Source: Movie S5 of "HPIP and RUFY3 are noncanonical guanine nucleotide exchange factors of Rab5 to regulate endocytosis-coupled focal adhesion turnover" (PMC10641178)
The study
The authors use the human breast cancer cell line MDA-MB-231 to ask how three proteins, HPIP, RUFY3 and the early endosomal GTPase Rab5, relate to each other, to focal adhesions and to cell migration.

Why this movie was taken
It is one of five live recordings of focal adhesions in cells given control siRNA or siRNA against HPIP, RUFY3, Rab5 or all three together. The caption does not name the condition; from the order in the matching figure this is probably the triple knockdown, but that is unsure. Cells were on fibronectin-coated plates and filmed about 48 h after transfection on an inverted fluorescence microscope. Red is fluorescently tagged paxillin, a focal adhesion marker (called DsRed-Paxillin in the methods, mCherry-Paxillin in the results). Single panel. The printed clock, apparently h:min:s, runs from 00:00:00 to 01:13:30; about 50 distinct frames suggests about 1.5 min apart. No scale bar is visible.

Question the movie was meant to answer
How do paxillin-marked adhesions change in position, size and brightness over time in these cells?

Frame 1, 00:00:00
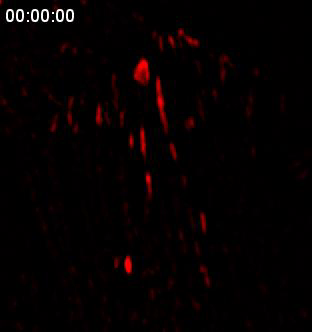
This MDA-MB-231 cell grips fibronectin through focal adhesions, where integrins span the membrane and adaptors such as talin, vinculin and paxillin couple them to contractile actin bundles. In migrating cells generally, small adhesions form under the advancing edge, some lengthen under myosin tension, and they must later come apart so the cell can move. Disassembly involves FAK signalling, calpain cleavage, microtubule targeting and integrin endocytosis; Rab5, on early endosomes, has been linked to the last. The experiment asks whether HPIP and RUFY3 work with Rab5 in this turnover. If all three are depleted here, which is likely but unconfirmed, slower disassembly would leave long-lived adhesions.

At the start the cell already holds mature adhesions: paxillin is concentrated in slender streaks, the longest in the central region, most pointing nearly the same way, which suggests pulling by roughly parallel stress fibres. Shorter plaques form a loose arc beyond them, probably near a cell margin, though the outline is unlabelled. Weaker paxillin spots could be young, dissolving or simply poor in tagged protein. The broad, rounded body with a dimmer centre does not look like a typical adhesion and may be a paxillin aggregate or a vesicle. One frame cannot reveal turnover; that needs the same plaques followed over time.

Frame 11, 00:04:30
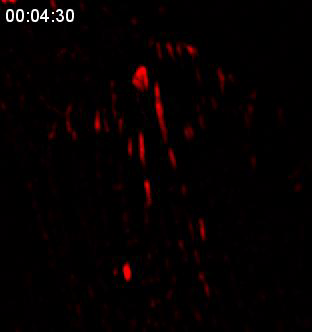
The cell keeps its central adhesions while remodelling several at the presumed margin. The long central streak and its neighbours retain their lengths, alignment and spacing over 4.5 min, so paxillin is still held there by what are probably tensioned integrin-actin links. The shared displacement of nearly all plaques is best read as stage drift rather than adhesion sliding.

Within the peripheral arc, the outermost part of a bent plaque loses paxillin, leaving short, separate streaks slightly further inward. Nearby, a hooked plaque loses much of its side arm and becomes straighter. Both fit loss of paxillin from the outer ends of the plaques while their inner parts persist or gain it, perhaps as the edge pulls back or actin tension realigns them; without an edge or actin marker, neither cause can be confirmed.

Persistent central adhesions are compatible with slow disassembly, but mature adhesions in other cells often last tens of minutes, so this interval is too short to implicate the knockdown.

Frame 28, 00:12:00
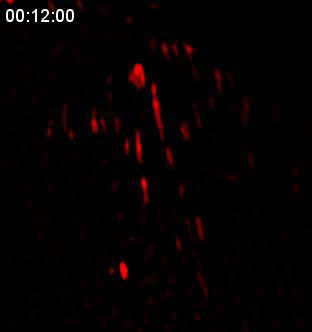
The cell is sorting its adhesions: the tensioned central ones persist while some weaker ones dissolve and others strengthen. The long central streak and its neighbours keep nearly the same length and alignment, now for 12 min. A paxillin-poor stretch near the long streak's marginward end, already shallowly present at the start, is deepest around 10:30. It could be uneven paxillin loading along one plaque as easily as the beginning of a division.

A thin adhesion on one side of the centre gradually thins to two faint remnants, and the end member of the marginal row loses paxillin. Bleaching should dim their neighbours too, so local disassembly fits better. The curved plaque farther out also breaks into a streak and a spot.

Meanwhile, a rounded patch beside the long streak gains paxillin and stretches toward the common axis, and two smaller spots toward the opposite end of the cell elongate. This probably reflects recruitment along pulling actin bundles, although actin is unlabelled.

Turnover is therefore not globally blocked; any knockdown effect on its rate needs the control for comparison.

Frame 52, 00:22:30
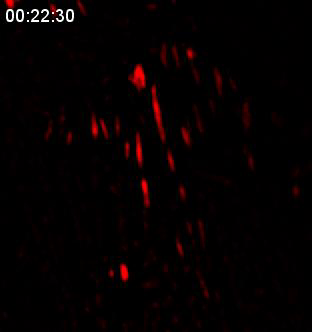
The cell keeps its tensioned central adhesions for 22.5 min while continuing to dissolve weaker ones. The long central streak still holds its length and alignment, and its paxillin-poor neck has largely filled in, leaving a continuous plaque with a tapered marginward end: paxillin was probably redistributed or recruited within one intact plaque.

Beside it, the rounded patch narrows into a slender streak along the common axis, strengthening the case for maturation under actin pull. On the other side of the centre, a thin adhesion roughly doubles its paxillin and lengthens, while the two faint remnants seen earlier disappear, completing that local disassembly. The patch and this thin adhesion also shift inward, away from the presumed margin, while the round body hardly moves. Stage drift cannot do that, so these plaques are either growing at their inner ends while eroding outside or sliding under pull. Toward the opposite end, one adhesion fades as two close neighbours strengthen, which argues against bleaching alone.

Nearly all plaques dim together at 21:00 and recover by 22:30, too synchronously for turnover; a focus or exposure change is likelier. Selective turnover continues, but its rate still needs the control.

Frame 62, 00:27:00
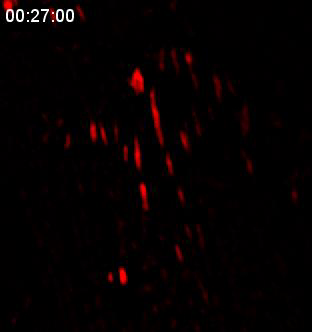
The cell spends these 4.5 min mostly holding its adhesions, with turnover confined to a few weak ones. The long central streak and its neighbours keep their length, spacing and alignment, now for 27 min, so their integrin-actin links probably remain under steady tension; their small common displacement again fits drift.

At the outer flank, one thin adhesion loses most of its paxillin, leaving faint spots while the short plaque beside it persists. This uneven loss favours local disassembly over bleaching. Toward the opposite end, a slender streak also fades, while the small spot beside the bright plaque gains paxillin and elongates slightly, probably through recruitment under pull.

The rounded body has neither elongated nor dispersed, further support for an aggregate or vesicle rather than a tensioned adhesion. Stable central plaques fit slowed disassembly, but equally fit ordinary mature adhesions.

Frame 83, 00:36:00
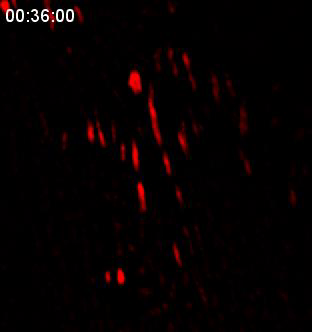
The cell keeps its central adhesions while remodelling the ends and weaker members of the array. The long streak remains continuous for a 36th minute, though its marginward end is thinner and fainter, so paxillin is being rearranged within a persistent plaque.

In the row to one side, the second adhesion steadily lengthens toward the presumed margin as a thin extension, while its bright neighbour hardly changes and the end member fades. Across the centre, a thin adhesion loses paxillin and the stronger plaque beside it gains a small marginward tip. In the marginal row, one adhesion separates into two spots while the next gains paxillin and elongates. Opposite changes in neighbours point to local assembly and disassembly, probably under uneven actin pull, rather than bleaching.

The rounded body loses its dim centre and side projection, becoming compact without elongating. This fits a condensing aggregate better than a hollow vesicle, though focus could contribute. Peripheral turnover still shows no complete block.

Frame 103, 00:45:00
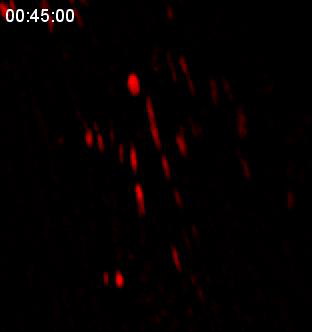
The cell is now trimming its adhesions at their marginward ends while their inner parts hold or gain paxillin. The long central streak loses its thin outer tip around 42:00 and does not regain it. Relative to the whole array, its outer half gives up about a quarter of its paxillin over these 9 min while its inner half gains almost a fifth, so by 45:00 the inner half is slightly the brighter. Its inner end keeps its position. In the row beside it, the second adhesion's extension breaks down to a faint spot, its bright neighbour shortens from the outside as its inner end advances, and the end member nearly disappears. The plaque across the centre also loses its recent marginward tip.

General dimming by 45:00 could hide weak tips, but it cannot make two halves of one plaque change in opposite directions. Local disassembly outside with recruitment inside is therefore likely, perhaps because the edge is retracting or tension is shifting inward; no edge or actin is visible.

The bright plaque farther inward gains about a fifth, so the array is being reinforced as well as eroded. In the marginal row, the two spots rejoin as one thin, dim streak, so the earlier separation was not lasting division. Whether this trimming is slower than normal needs the control.

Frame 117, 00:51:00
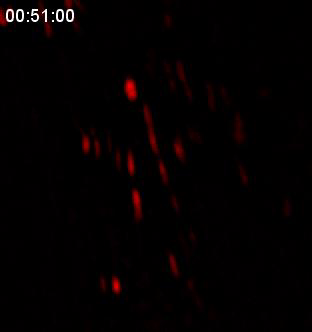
The cell keeps losing paxillin from the outer half of its longest adhesion and from weaker plaques of the side row, while its strongest plaques hold. The long central streak stays continuous, now for 51 min, and its inner end keeps its position. Relative to the whole array, its outer half loses over a quarter more while its inner half changes by only a few per cent, so marginward disassembly probably continues rather than a weak end merely dropping out of view. In the side row, the second adhesion loses about a third of its paxillin and the end member vanishes; their bright neighbour and the bright plaque farther inward hold steady.

This is overlaid on a change that is not biological: signal recovers slightly at 46:30, then falls across almost the whole array, including plaques far apart. Such a shared loss fits focus or exposure change better than coordinated disassembly, and it may exaggerate losses in the faintest plaques. The thin marginal-row streak again appears as two spots, but given its earlier rejoining and the general dimming, this is not good evidence of division.

No clear new adhesion appears, though weak ones could now be missed. The unequal losses show that local turnover continues among long-lived adhesions.

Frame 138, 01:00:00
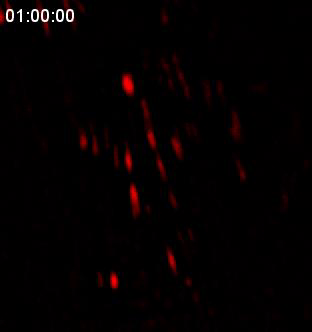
The cell is redistributing paxillin inside its longest central adhesion rather than releasing it. The streak's inner segment, already the brighter one, gains about a fifth relative to the whole array while the outer segment loses a little. The paxillin-poor stretch between them deepens into a clear neck from about 55:30 to 60:00. The overall length barely changes, so this is probably uneven loss and recruitment within an anchored plaque, perhaps as tension concentrates on the inner part. An earlier neck, nearer the marginward end, refilled, so lasting division is not established.

Most neighbouring plaques keep their spacing and orientation. Their signal rises again from 52:30, so the earlier shared dimming was largely focus or exposure rather than coordinated disassembly.

Turnover continues on a small scale. A faint paxillin spot becomes visible beside the inner end of the bright plaque farther inward at about 55:30 and remains, possibly a nascent adhesion. In the side row, the end plaque, long among the brightest, loses about a quarter of its paxillin, and in the marginal row one adhesion weakens while its neighbour holds or gains, which bleaching alone cannot explain. The cell can therefore probably still assemble adhesions, while its central ones have lasted an hour; calling that abnormally long still needs the control.

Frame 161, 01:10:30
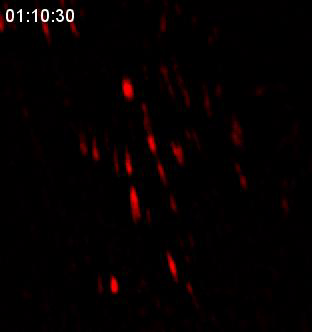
The cell keeps its central anchorage while paxillin declines in some plaques and builds up in their neighbours. The longest central streak still has a bright inner and a dimmer outer segment and has not separated; the inner one gains further as the outer one fades, so this is more likely a sustained uneven distribution within one plaque than division in progress. The common displacement again fits drift.

In the row to one side, the end plaque, long among the brightest, steadily loses more than a third of its paxillin over these 10.5 min, while the next one gains nearly half. In the marginal group, two spots join into a continuous thin streak as its neighbour's outer part fades. These opposite changes point to local turnover rather than bleaching, although they do not show that paxillin passes from one plaque to the next.

The faint spot beside the bright plaque farther inward has persisted and lengthened along the common axis, supporting a nascent adhesion now maturing, probably under actin pull. A spot toward the opposite end also stretches into a streak with a thin tail, and the strongest adhesion near it continues to gain paxillin.

Assembly and disassembly thus both continue past 70 min; only the control can show whether either is slowed.

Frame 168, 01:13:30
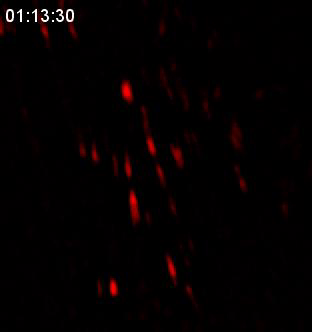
At 73.5 min the cell still has its central adhesions in place, while paxillin declines mainly in weaker plaques. The longest central streak keeps its bright inner and dimmer outer segments and its neighbours keep their spacing, so these anchors have lasted about 73 min, probably held by sustained actin tension.

In the marginal group, the adhesion whose outer part was already fading loses more paxillin through its middle, leaving a short inner remnant and a faint outer spot, and the thin streak beside it also loses more than half of its signal. The end plaque of the side row declines further and shortens from its marginward end. All exceed the general dimming of the array over these 3 min and the marginal plaque and side-row plaque continue earlier losses, which favours local disassembly; focus or exposure may still exaggerate the faintest. The presumed nascent adhesion beside the bright plaque farther inward looks weaker, but the change is hardly more than that general dimming and lies within its earlier fluctuation, so it is not evidence that it is dissolving.

Long-lived tensioned adhesions thus coexist with turnover of weaker ones. That is compatible with slowed disassembly after knockdown, but rules out a complete block; the control must set the normal lifetime.

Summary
This MDA-MB-231 cell holds fibronectin through paxillin-marked adhesions, where integrins are coupled to actin bundles. Their shared alignment suggests parallel actin pull, though actin is unlabelled.

The strongest central plaques lasted the whole recording, which runs to 01:22:30; their common displacement fits drift. Weaker members turned over. By 04:30 a bent marginal plaque had lost its outer part, and by 22:30 a thin adhesion near the centre had dissolved. Most of the marginal row had faded by the end. Others grew: a rounded patch beside the long streak became an elongated plaque, a bright plaque farther inward gained almost threefold, and a weak spot toward the opposite end more than tenfold. Several plaques also moved inward as their outer ends eroded.

From about 36:00 the long streak lost paxillin from its outer half as its inner half gained, with a clear neck from 55:30. A new spot appeared at about 55:30, lengthened, and was brightest after 81:00. Turnover was therefore selective: persistent plaques were remodelled while weaker ones dissolved and a few formed or grew.

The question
The movie answers this in large part for one cell. The frames at 00:00, 22:30, 36:00, 60:00, 73:30 and 82:30 show central adhesions persisting while others lengthen, erode from the marginward end, shift inward, appear or vanish. Paxillin rises in some plaques as it falls in neighbours, and in opposite halves of one plaque, which supports local assembly and disassembly. Array-wide dimming, as at 21:00, 51:00 and 73:30, is mostly focus or exposure, because signal later returns.

Disassembly is not completely blocked. Long life alone does not show that it is slowed: roughly 40–55% of plaques followed from the first image lasted 73.5 min here, and roughly 45–65% did in the paper's four companion recordings. That is one cell each, with conditions not named. Whether HPIP, RUFY3 or Rab5 sets the rate needs many cells and identified controls.

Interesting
1. The side-row plaques, the patch beside the long streak and the growing plaque toward the opposite end all move inward by about a sixth to a third of the long streak's first length (00:00–82:30), while nearby plaques stay put. The shift is clear; sliding under pull or growth inside with loss outside could cause it. In other cells, a local burst of contractility makes adhesions slide inward and rapidly disassemble (PMC11217342), but here several survive. Imaging actin with paxillin, photobleaching stripes across plaques and mild myosin inhibition would separate these.

2. The long streak's outer half loses about two thirds of its paxillin while its inner half more than doubles (36:00–82:30 for most of the change). Tension or paxillin exchange may differ along one plaque. The pattern is clear and lasting, but the cause is a guess. FRAP of each half with a vinculin tension sensor could test it, using a membrane marker to show whether the edge retracts.

3. The rounded body loses its dim centre and compacts by 36:00, yet never elongates like an adhesion. It may be a paxillin aggregate or an endosome-related structure; confidence in either is low. Z-stacks, FRAP, endosome and lysosome markers, and endogenous paxillin staining would identify it or expose an overexpression artefact.

